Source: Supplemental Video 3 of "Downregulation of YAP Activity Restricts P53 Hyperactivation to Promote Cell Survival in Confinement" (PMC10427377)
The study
The authors build PDMS microfluidic devices whose 200 µm long microchannels join two larger channels, a cell and a media reservoir. Walls carry an anti-adhesive layer, which light patterning removes along about 75% of each microchannel so that Collagen I can be deposited there. They culture single human cells inside and study how they respond to different channel widths and heights.

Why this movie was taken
It is part of the testing of the device. The label reads "Human HT-1080 Fibroblast cells"; the paper calls HT-1080 a fibrosarcoma line and also films dermal fibroblasts, so the label is ambiguous. No treatment or fluorescent marker is indicated; the image is greyscale transmitted light. One panel shows several parallel vertical microchannels. Their narrow look and the video number suggest the laterally confined type (about 3 µm wide, 10 µm high), but the caption does not say so, nor confirm the coating. Printed clock 00:00 to 18:00 (h:min), 55 frames, so about 20 min apart if evenly spaced. Scale bar 50 µm.

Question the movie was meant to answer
Where are the cells along the microchannels over 18 h, and do they stay inside or leave?

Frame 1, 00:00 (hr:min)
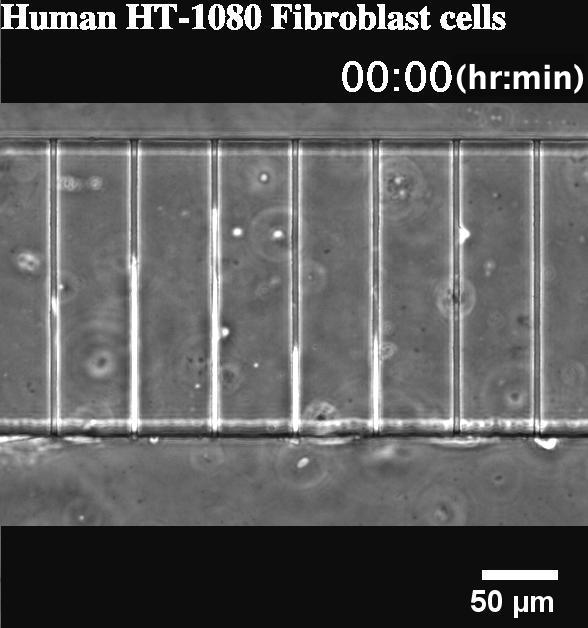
HT-1080 cells are motile mesenchymal cells, usually treated as a fibrosarcoma line. On open collagen they spread and crawl using integrin adhesions, actin-driven protrusion at the front and myosin contraction at the rear. In a channel narrower than the cell, the walls force the body and nucleus into a column and leave only two directions of travel. If this device carries the patterned coating, collagen gives cells a grip over about 75% of each 200 µm channel, and the anti-adhesive remainder should discourage them from crawling out. The movie tests whether they stay inside for 18 h.

At time zero, loading has already succeeded in at least four of the seven channels. Phase-bright cell material fills these from near one mouth inward, over roughly 55 to 145 µm, while the cell-free stretches beyond look dark. The shorter columns could each be one elongated cell; the longest may hold two or more in line, since no boundaries or nuclei can be resolved. One outer channel has only a small bright spot of uncertain identity, and the other two show no clear cell. Flattened cells line the reservoir wall beside the occupied mouths, so that side is probably the cell reservoir. A single frame cannot show whether the confined cells are advancing, retreating or settled.

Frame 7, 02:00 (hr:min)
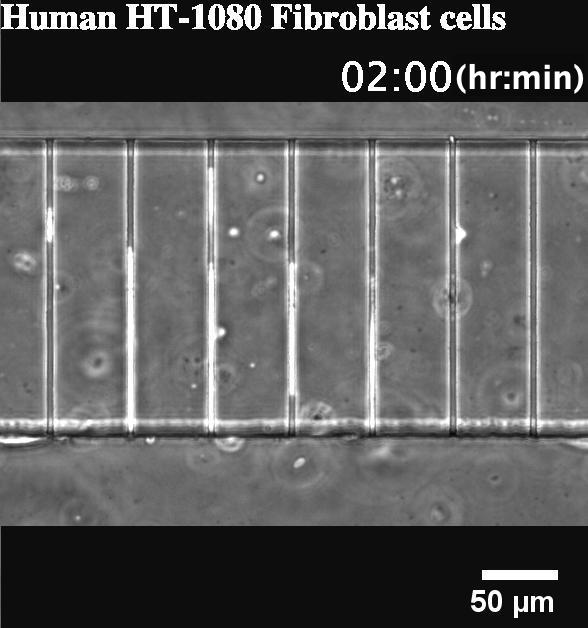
The confined cells are actively motile, but none clearly crosses a whole channel and leaves. The fourth channel's cell shows this best: its front advances and retracts for most of the interval, then in the last 20 min gains about 35 µm while its rear comes free of the loading mouth. It now lies wholly inside as an 87 µm column, which fits front protrusion followed by myosin-driven rear release. The second channel's front fluctuates with little net progress, probably protrusion and retraction with the body still anchored.

In the third channel the long column now shows a gap behind a leading piece, supporting two cells in line, though a thinned single cell is possible. The uncertain spot in the outer channel is probably a compact cell: it jumps some 55 to 65 µm between 00:20 and 00:40, then stays put, about 20 µm long. That burst, around 3 µm/min, is fast for mesenchymal crawling, so weakly adherent migration or a push by flow are both plausible.

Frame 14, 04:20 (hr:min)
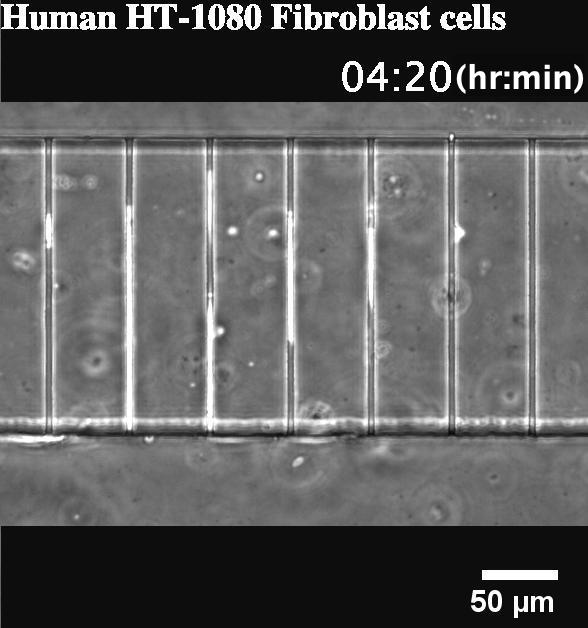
The confined cells can reverse within their channels, but overall most push deeper, and none visibly leaves. The fourth channel's cell gives up about 35 µm by 02:40, its rear back near the loading mouth. By 03:20 its front has regained some 60 µm and the cell is stretched to over 100 µm with thin tips. It slips back about 20 µm at 03:40, then moves in again, so that at 04:20 it is near 87 µm long and some 35 µm deeper than at 02:00. Neither the earlier rear release nor the later advance was therefore a commitment to one direction. Competing protrusions at the two ends, with myosin pulling in whichever loses, could explain this.

The fifth channel's cell now has its bright body clear of the mouth, with a thinner tail behind, while the second column lengthens to about 147 µm without freeing its rear. In the third channel, the trailing piece's front falls back about 20 µm while the leading tip holds overall, strengthening the two-cell reading. The compact outer cell barely moves. Reservoir cells reshape and spread along the wall without clearly entering.

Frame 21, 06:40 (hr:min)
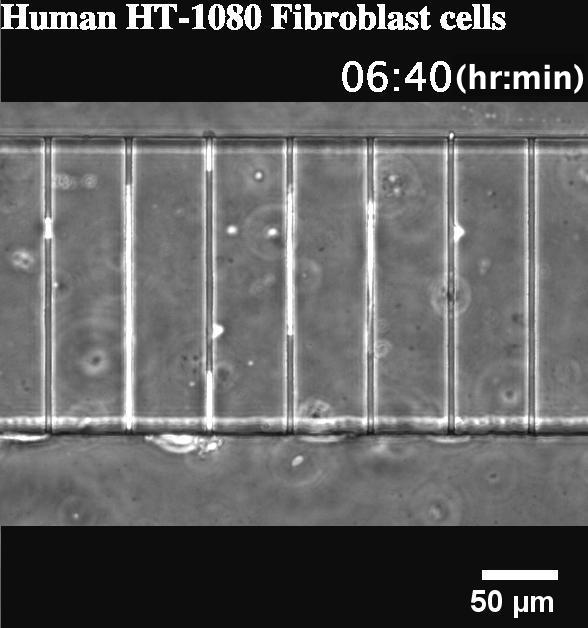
The third channel's two occupants separate in opposite directions, and each reaches an end of the channel. The leading cell advances its front by about 20 µm after 05:00 and draws in its rear by about 35 µm after 04:40. It ends as a short column of roughly 20 µm against the far mouth, where a small dark bump at 06:40 is probably its front starting to emerge. The trailing cell's front withdraws about 50 µm toward the loading side, while a thin projection at 04:40 and then a bubbled mass grow outside that mouth. The mass is there before the next reservoir cell reaches it, so it is most likely the trailing cell's own rear, partly emerged and probably blebbing. The roughly 130 µm gap makes two cells far likelier than one thinned cell. Contact repulsion could have polarised them apart, but independent migration is possible.

The fourth channel's cell falls back some 20 µm between 05:00 and 05:20, then its front recovers about 25 µm, so direction remains unstable. The second column stretches to about 160 µm, still anchored at the loading mouth, while the fifth and compact outer cells gain little. A reservoir cell, thickened into a dome, crawls along the wall past the second channel's mouth and touches the bubbled mass at 06:40 without entering.

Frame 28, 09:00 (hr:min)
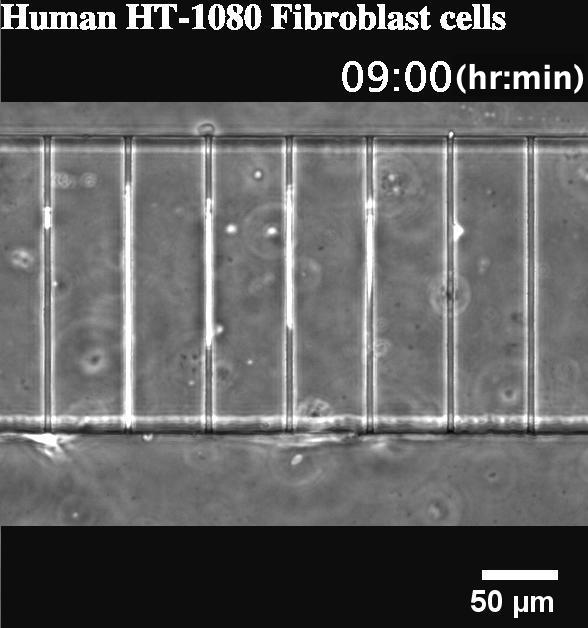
One occupant now leaves its channel: the third channel's leader, supporting the earlier reading of its bump as an emerging front. It pushes a dark protrusion out of the far mouth at 07:00, and by 07:20 the channel's end is empty and a rounded outline sits outside. That body is only about 10 µm across, so a small cell or a large fragment is possible. It stays there to 09:00 without clearly spreading, perhaps because it finds little adhesion.

The trailing cell reverses inward. Its front gains about 25 µm by 07:20 and some 80 µm more by 08:00, roughly 2 µm/min. Its tail then pulls in by 08:20, leaving a column of about 95 to 100 µm wholly inside. The bubbled mass outside vanishes as the column lengthens, favouring re-entry of its own rear. This starts just after the crawling neighbour overlaps the mass at 07:00 and moves on, so contact may have helped trigger the reversal.

The fourth cell lurches: by 07:40 its front drops back about 32 µm and its rear about 38 µm toward the loading mouth, and by 08:00 the front has recovered fully and the rear mostly. Its neighbours do not follow, so this looks like the cell's own repolarisation, not flow. The fifth cell draws in its tail, the compact cell creeps a few micrometres deeper, and the second makes little net progress.

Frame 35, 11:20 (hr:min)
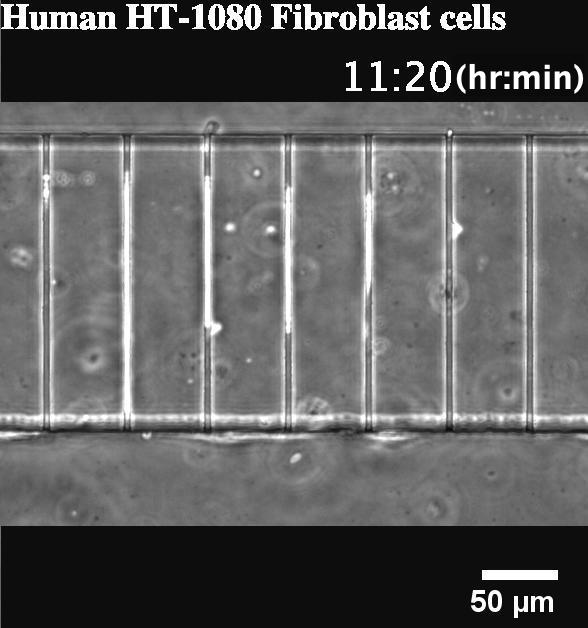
The confined cells slow down overall and all five stay inside, their leading ends converging about 23 to 37 µm short of the far mouth. The fourth cell probes past that zone, reaching about 19 µm from the mouth by 10:20, then falls back over 20 µm by 11:00 and regains part of it. The second reaches about 21 µm at 11:00 and slips back slightly, its rear still at the loading mouth. Probing followed by retreat suits a soft limit, perhaps the edge of the collagen if this device is patterned, though the occupant that left at 07:20 had crossed it.

The third channel's cell still translocates, its front and rear each moving roughly 12 to 15 µm inward while its length stays near 100 µm. This is about 0.1 µm/min, against 2 µm/min earlier, so protrusion and rear release now look coupled but slow. The compact outer cell creeps about 20 µm and becomes beaded, perhaps through blebbing, which is prominent in HT-1080 cells in soft three-dimensional gels (PMC3857815); early fragmentation is also possible.

The escaped cell changes outline but remains rounded at the mouth. Reservoir cells flatten along the wall without entering.

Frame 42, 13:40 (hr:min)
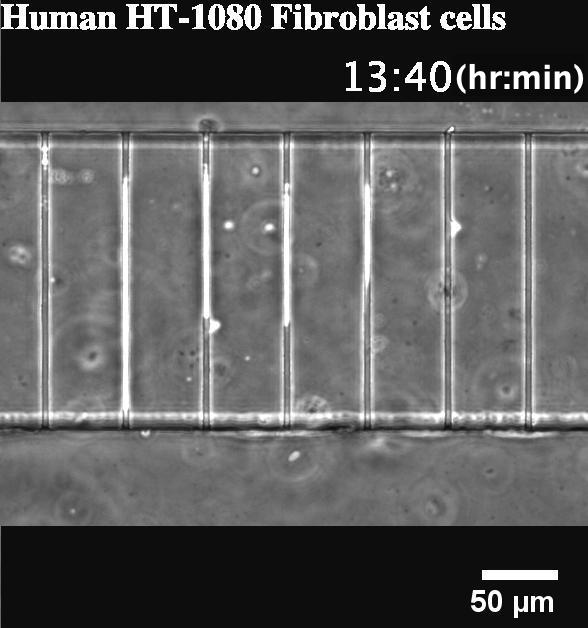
The confined cells keep testing both ends of their channels, and no further cell leaves. The second cell shows this best: by 12:40 it shifts inward by roughly 10 µm and frees its rear from the loading mouth for the first time, yet by 13:00 it has slid back. Front and rear move together, so adhesions seem able to release at either end, with neither end holding dominance.

The compact outer cell resumes creeping, gaining about 20 µm, nearly half of it in the last 20 min. It is now within about 10 µm of the far mouth, past the limit the leading ends shared at 11:20, which weakens the collagen-edge reading. It stays beaded and leaves small specks behind, perhaps membrane remnants; with so little structure visible, blebbing migration and passive drift of a dying cell both remain possible.

The third, fourth and fifth cells gain only a few micrometres. The escaped cell repeatedly changes outline at the mouth without spreading, and reservoir cells redistribute along the wall without entering.

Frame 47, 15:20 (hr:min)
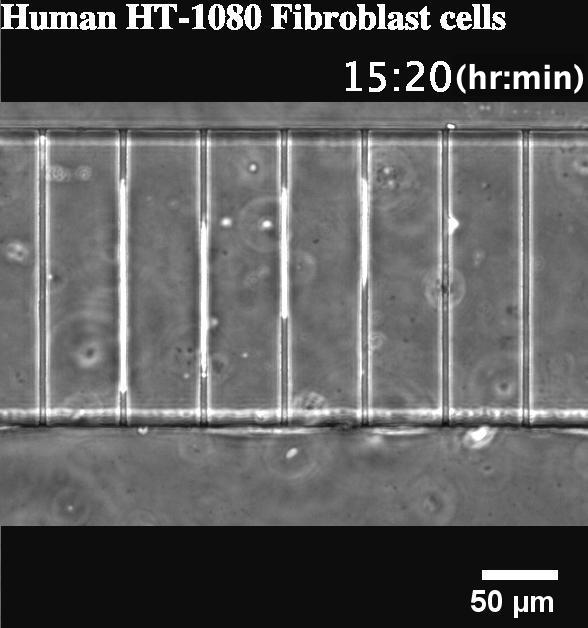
The third channel's cell reverses polarity and migrates back toward the loading reservoir. Its former front withdraws first; the opposite end then speeds up, reaching roughly 0.5 to 0.7 µm/min. Both ends move about 40 µm in total and length stays near 100 µm, so protrusion and retraction remain coupled, probably because myosin contraction now dominates at the far end. The second cell frees its rear again, this time holding it some 20 µm inside the mouth, while its front gains nothing and the column shortens. The fourth slips back about 10 µm and recovers; the fifth barely moves.

The escaped cell stays at its mouth until 14:40, appears some 65 µm along the wall by 15:00, then is gone from view. That abruptness suggests detachment and drift, though fast crawling is possible. The compact cell reaches the far mouth but shrinks to a small remnant, with nothing visible outside, leaving exit or disintegration unresolved. A reservoir cell rounds up without entering, perhaps loosening its adhesions or preparing to divide.

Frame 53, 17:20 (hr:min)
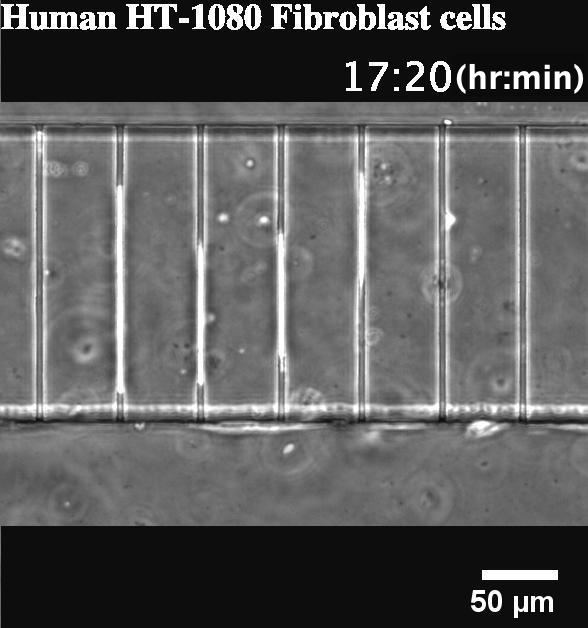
The fourth channel's cell now reverses and commits to migrating toward the loading reservoir, joining its neighbour in the third. It barely shifts until 16:00, then both ends travel together, about 30 to 35 µm in total, while length stays near 85 µm. At 17:20 its loading-side tip is thinner and uneven, probably fresh protrusion ahead of the body.

The third cell first pulls in its beaded loading-side tip and pauses, then resumes after 16:00. Its far end withdraws about 17 µm and the opposite end gains less, so it shortens slightly. With the fifth cell stationary and the second making little net progress, bulk flow seems unlikely; independent repolarisation fits better.

The second cell briefly reaches the loading mouth at 16:40, then retreats, so any adhesive limit there is permeable. No confined cell leaves. The rounded reservoir cell relaxes partly into a thick spindle by 16:00 but does not flatten back onto the wall, and no daughters appear. HT-1080 mitosis takes about 1 h in other work (PMC6627020), so division is now less likely and loosened adhesion fits better. The remnant in the outer channel stays put.

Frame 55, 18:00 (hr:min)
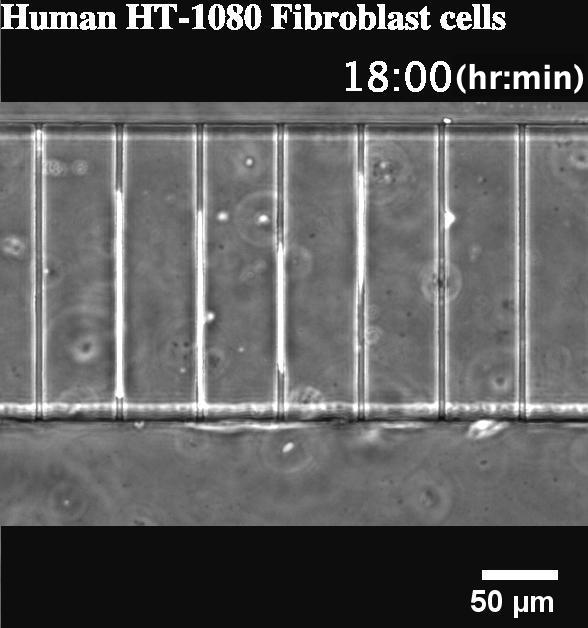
The third channel's cell now extends at both ends, so its migration toward the loading reservoir was not a lasting commitment. The loading-side tip advances first, gaining roughly 10 µm by 17:40. The far end then regains about 17 µm in the last 20 min, stretching the cell from about 93 to 128 µm. This probably reflects two competing protrusive fronts, with weaker myosin pull along the body; bulk flow could not drive opposite ends apart. The loading-side tip stops close to the mouth, without clear emergence.

The fourth cell keeps migrating toward the loading side: its bright body fills the thin tip, then its rear withdraws about 6 µm. The second shifts only a few micrometres and the fifth barely moves.

At 18 h, four clear cells remain inside, still shape-changing; one visibly left, and the compact cell's fate is unresolved. Confinement therefore retains most cells without arresting them, though this movie cannot separate the effects of geometry and coating.

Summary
HT-1080 cells squeezed into narrow channels become columns that can move only forward or back. Probably actin protrusion at the winning end and myosin-driven retraction at the other move them, with collagen grip if the patterned coating is present. At 00:00 cell material extends inward from the loading mouths of four channels, and a compact cell sits in a fifth. Most cells push deeper, unsteadily: the fourth channel's cell freed its rear by 02:00, slipped back by 02:40, advanced by 04:20, and at 07:40 lurched back over 30 µm before recovering within 20 min. In the third channel two occupants separated by 06:40. The leader left through the far mouth by 07:20; the follower, whose rear had probably bulged out of the loading mouth from about 04:40, moved wholly inside by 08:20. Motion then slowed, with leading ends 23 to 37 µm short of the far mouth at 11:20. The third cell reversed by 15:20 and the fourth by 17:20, while the fifth barely moved after about 05:00. At 18:00 the third was extending at both ends.

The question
The movie answers this partly. Of six probable confined cells, four are still inside at 18:00, in the second to fifth channels and mostly away from the far mouth. One clearly left: the third channel's leader, whose exit falls between 07:00 and 07:20 and whose rounded body sits outside the mouth at 11:20. It is small, so a fragment is not excluded. The compact cell's fate is unresolved, because only a remnant lies near the far mouth from 15:20. Confinement thus retains most cells while they keep moving. Unresolved boundaries and nuclei leave the cell count uncertain, especially in the long second column. In the same study's movie of HT-1080 cells in wider channels (Supplemental Video 1), cells shuttle back and forth and usually turn about 30 to 45 µm short of the far mouth. A limit there therefore does not need narrow walls and fits a coating edge, but without uncoated narrow channels the two influences cannot be separated here.

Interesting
1. The fourth cell nearly keeps its length while reversing direction: about 87 µm at 02:00 and 84 µm at 18:00, despite stretching to over 100 µm at 03:20. This could mean membrane tension or myosin couples its two ends. I am confident of the lengths, not the mechanism. Membrane-tension probes, live myosin imaging and mild blebbistatin would test it.

2. Entry and exit both seem restricted. Reservoir cells crawl past open mouths without clearly entering, and leading ends probe to about 20 µm from the far mouth, then retreat. Breast cancer cells on adhesive stripes likewise lose their leading edge at the stripe's end and repolarise (PMC7153896). An adhesive limit is favoured by the wider-channel movie, but the cost of nuclear squeezing could add to it; confidence is moderate, since some cells crossed these limits. Imaging labelled collagen and nuclei, with fully coated controls, would separate them.

3. The compact cell jumps 55 to 65 µm in 20 min, about 3 µm/min against average speeds of 0.2 to 0.4 µm/min for HT-1080 cells in collagen gels (PMC6627020), and later becomes beaded and sheds specks. It could be weakly adherent blebbing migration or a dying cell carried by flow; I cannot decide. Membrane and caspase reporters with tracer beads and faster imaging would.

